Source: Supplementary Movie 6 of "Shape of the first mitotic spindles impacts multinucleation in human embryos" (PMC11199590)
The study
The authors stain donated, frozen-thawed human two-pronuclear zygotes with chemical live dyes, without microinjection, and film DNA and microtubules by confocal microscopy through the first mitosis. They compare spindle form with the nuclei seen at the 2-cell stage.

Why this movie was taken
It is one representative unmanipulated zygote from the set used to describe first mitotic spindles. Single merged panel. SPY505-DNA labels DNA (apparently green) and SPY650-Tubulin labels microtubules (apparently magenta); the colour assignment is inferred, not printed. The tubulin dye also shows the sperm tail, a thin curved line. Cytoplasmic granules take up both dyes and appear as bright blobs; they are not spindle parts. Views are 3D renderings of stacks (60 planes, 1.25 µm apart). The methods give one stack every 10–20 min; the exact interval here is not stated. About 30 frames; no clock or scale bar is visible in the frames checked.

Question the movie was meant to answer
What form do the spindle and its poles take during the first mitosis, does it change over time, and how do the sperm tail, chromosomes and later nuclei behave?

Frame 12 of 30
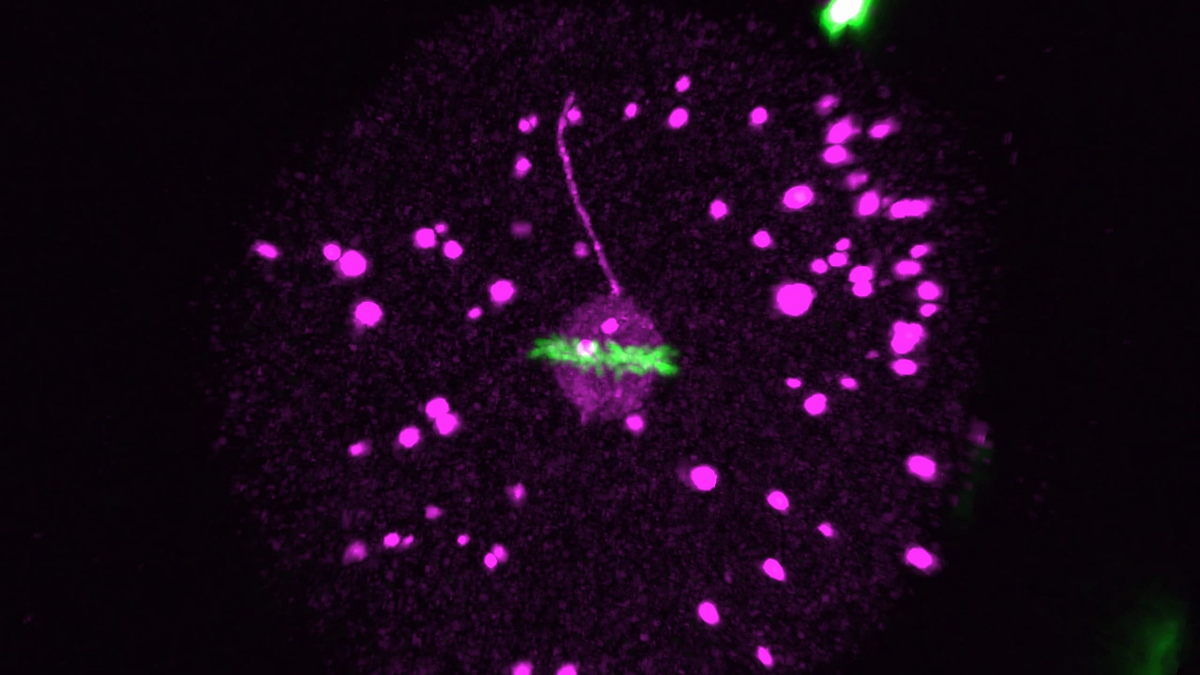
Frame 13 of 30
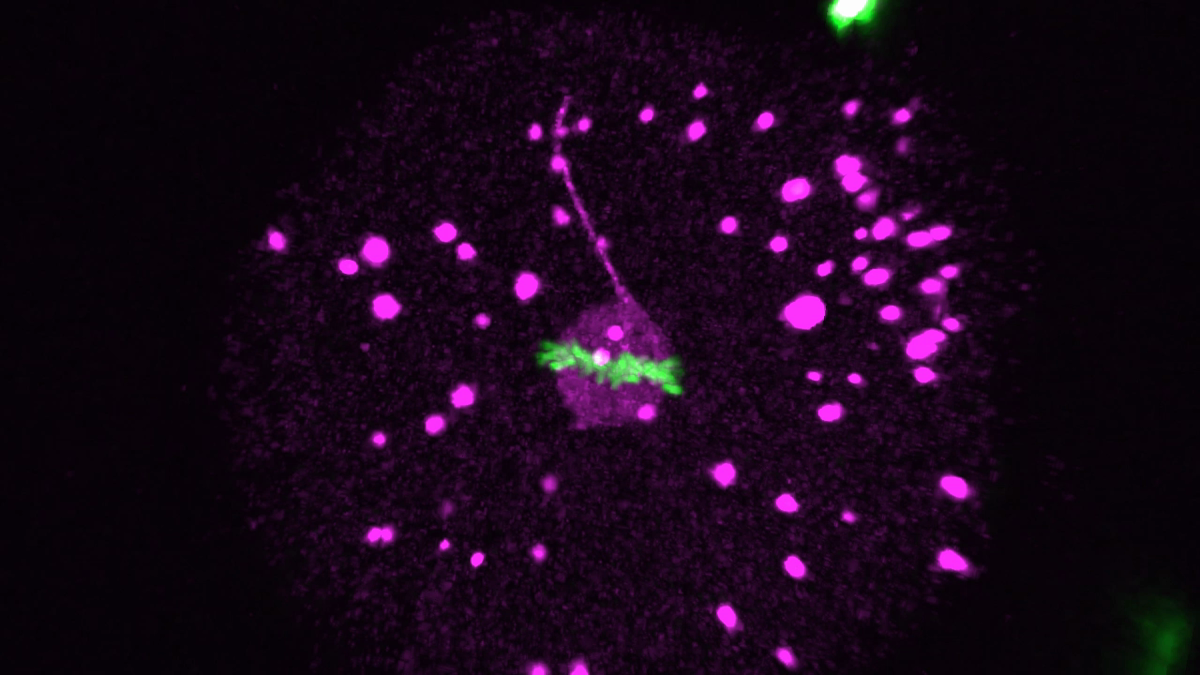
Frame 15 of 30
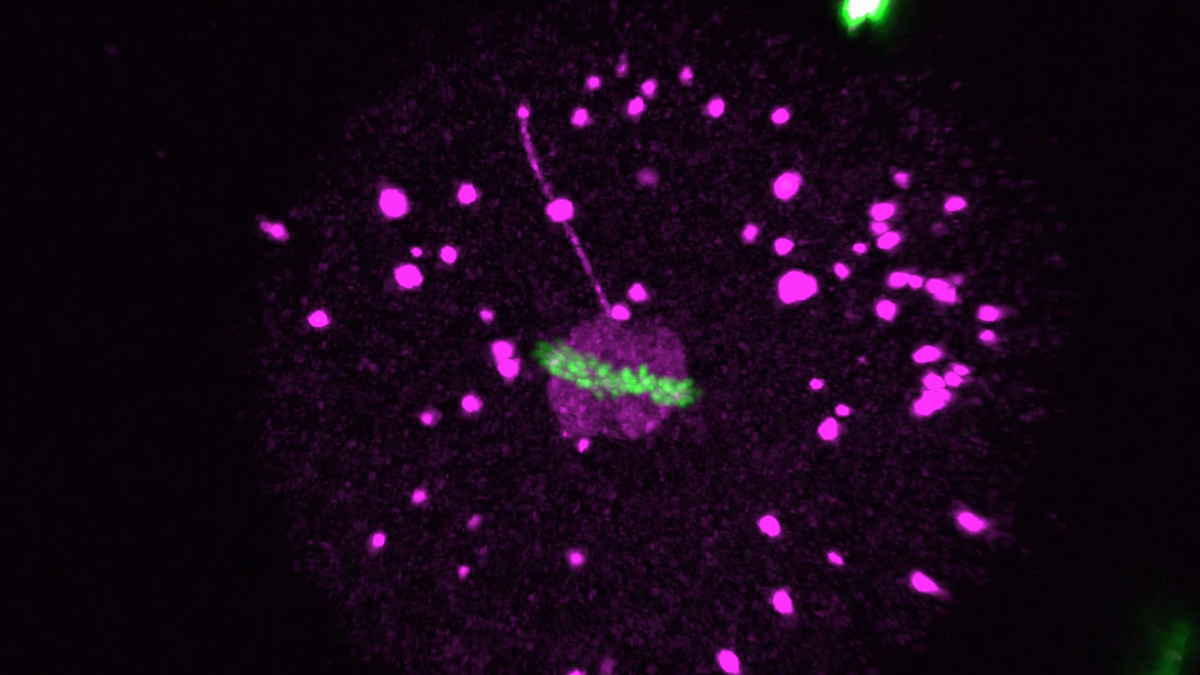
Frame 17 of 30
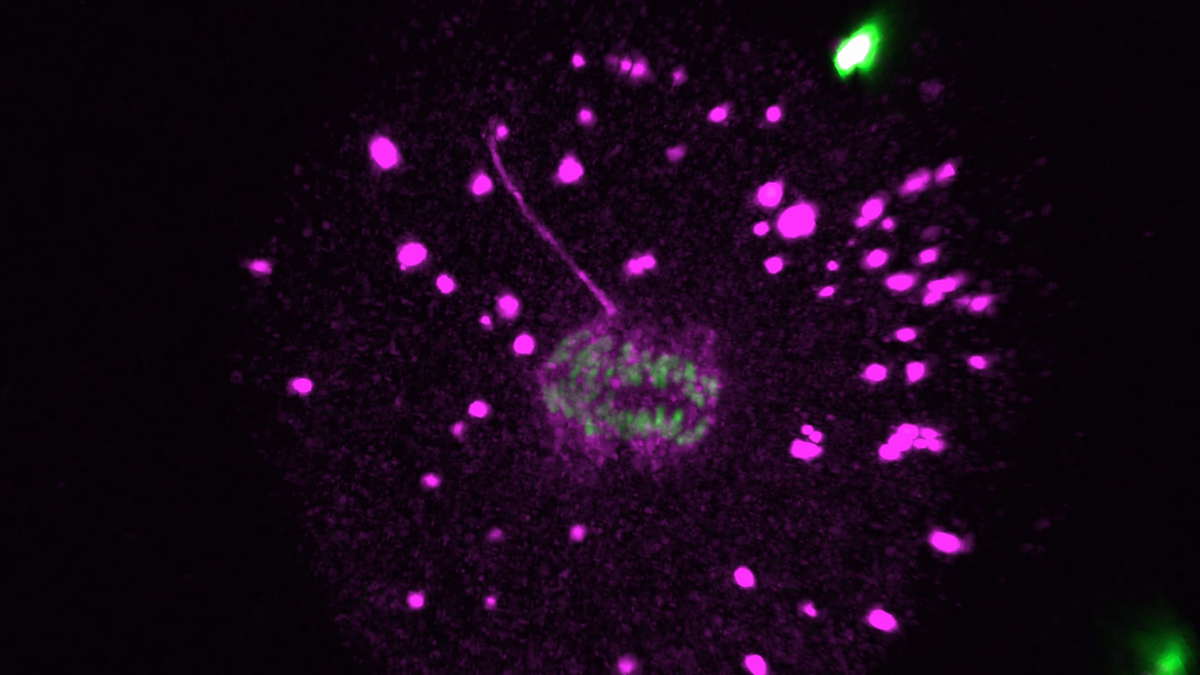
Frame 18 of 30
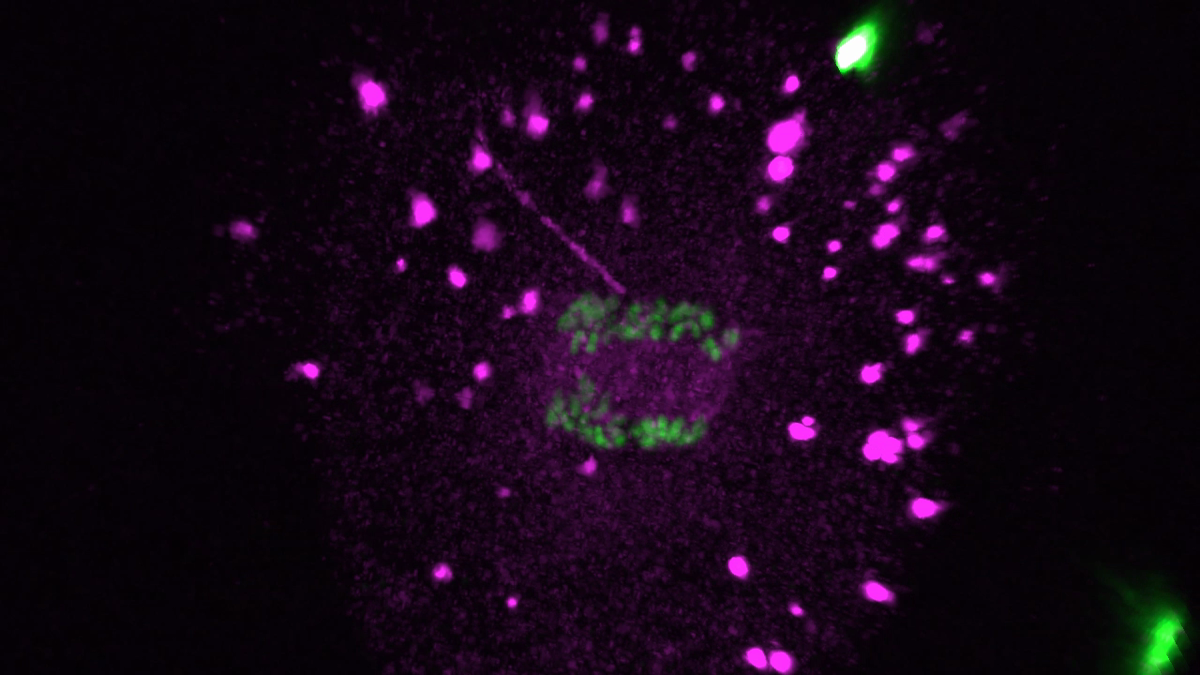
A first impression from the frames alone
The spindle spreads sideways just before anaphase without lengthening. Seen: after a long stable phase as a short barrel, the tubulin barrel widens over frames 13-16. Its ends flatten and its microtubules come close to the edges of the plate; chromatid sets are apart in frame 17. Known: many spindles keep or tighten their poles before anaphase. Inference: weakly held poles may give way late, through falling pole-focusing activity or changing microtubule turnover near anaphase onset. The timing makes it a possible precursor of the broad chromosome sets. A turn of a flattened spindle about its own axis could add to the change.

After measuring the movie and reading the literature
Human zygote spindle's poles spread before anaphase
In this one human zygote both ends of the first mitotic spindle blunt and its projected outline grows wider, but not longer, over the last few frames before the chromosomes separate; the source paper already reports the opening of the poles for this same movie.

The decisive test could not be run: without raw stacks, spindle width cannot be measured in both transverse directions. What follows is one zygote in projection.

In that zygote the spindle holds a compact, pointed form through frames 9-12 and then opens. Near its ends the tubulin body goes from 82 and 87 px to 135 and 127 px by frame 16, while length does not grow (140 +/- 11 to 121 px). Chromatids are apart in frame 17. The tail-side increase holds at all four thresholds; the far-side increase falls to x1.10 at the strictest, probably because a notch divides that end. The plate widens too, so relative to the plate the poles gain less, 0.56 to 0.72.

Zoom is excluded by granule spacing. A change of view is not: the plate tilts, vertical granule spacing stretches, and the rotation test rests on 12 tracks. Corners, a notch and a lost point are hard to make by rotation, so I infer a real opening, perhaps exaggerated.

Movie 4, corrected for its zoom, follows the same course (94 to 142 and 94 to 136 px). By eye it may be the same zygote from behind; two matching tests did not show this but had little power. I do not count it. Among the four other movies, none clearly blunts at both ends and one, Movie 5, blunts at one. Movie 3 rises on one side while its pole stays pointed, so the ratio alone is not specific. Tubulin approaches the plate edges in all four.

The paper already says this. Fig. 3b is this movie, with focused poles at 1:00 and both poles defocused at 2:20, and the text puts the change in the last half of metaphase. Eleven of 26 bipolar spindles defocused, five at both poles; the median onset is 80 min after envelope breakdown. Fig. 6b draws the opened spindle with a broad plate, and Supplementary Table 3 lists the embryos.

Cause is untested. The authors suggest centrosomes that do not hold the poles and mention low KIFC1; the reader's falling pole-focusing activity is in the same spirit, but nothing here measures it. Bovine zygotes, by the passage read, have barrel spindles with mostly separated centrosomes. What remains is a width time course for one projected spindle: real enough to confirm the observation, too little to be new.

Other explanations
(1) Turn of a flattened spindle about its own axis, or a change of view: the plate tilts from 6 to 13-14 degrees and granule spacing stretches vertically; a rear view would show the same silhouette, so Movie 4 does not settle it. Against: corners, notch and loss of the pointed end are changes of outline. Main cause 0.09; contributor 0.3. (2) Zoom: tested and rejected for Movie 6, 0.01. (3) Start of anaphase: may add at frame 16, but width rises from frame 13, about 40 min before frame 17 if frames are 10 min apart; alone 0.04. (4) Threshold or display: tail-side rise holds at four thresholds, 0.01 alone. (5) Two parental half-spindles parting inside one barrel: fits the notch; no parental marker, so untested and compatible with the best explanation.

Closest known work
PMC11199590 (source, opened): same movie, same pole opening, same time; what is left is only a width, length and plate time course for one projected spindle. PMC8563290 (bovine zygotes, opened by passage): metaphase spindles are barrel-shaped with mostly separated centrosomes; the passage shown does not describe late opening from focused poles. PMC10348741 (abstract only, not opened): dynein-inhibited, unfocused mammalian spindles keep mean fibre length, similar to no lengthening here, but drug-treated cells.

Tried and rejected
Outline segmentation was contaminated by tail and granules; replaced by masked profiles. Cell-outline scale failed because the cell leaves the frame; replaced by granules. Whether Movies 4 and 6 are the same zygote: two granule-matching tests did not show it (16 against 15 of 54; mirror 11-13 against same-hand 12-13), and the positive control only reached 16 against 12, so the test has little power. By eye the late frames look like mirror images, and the authors' table scores the AR 1.18 embryo as bilaterally defocused, which fits but does not prove it. Tubulin nearing the plate edges also occurs in the four other movies (Movie 1 0.83 to 0.91, Movie 3 0.83 to 1.01, Movie 5 0.88 to 1.10, Movie 7 0.82 to 0.91 by frame 53), so this part is not particular to this spindle.

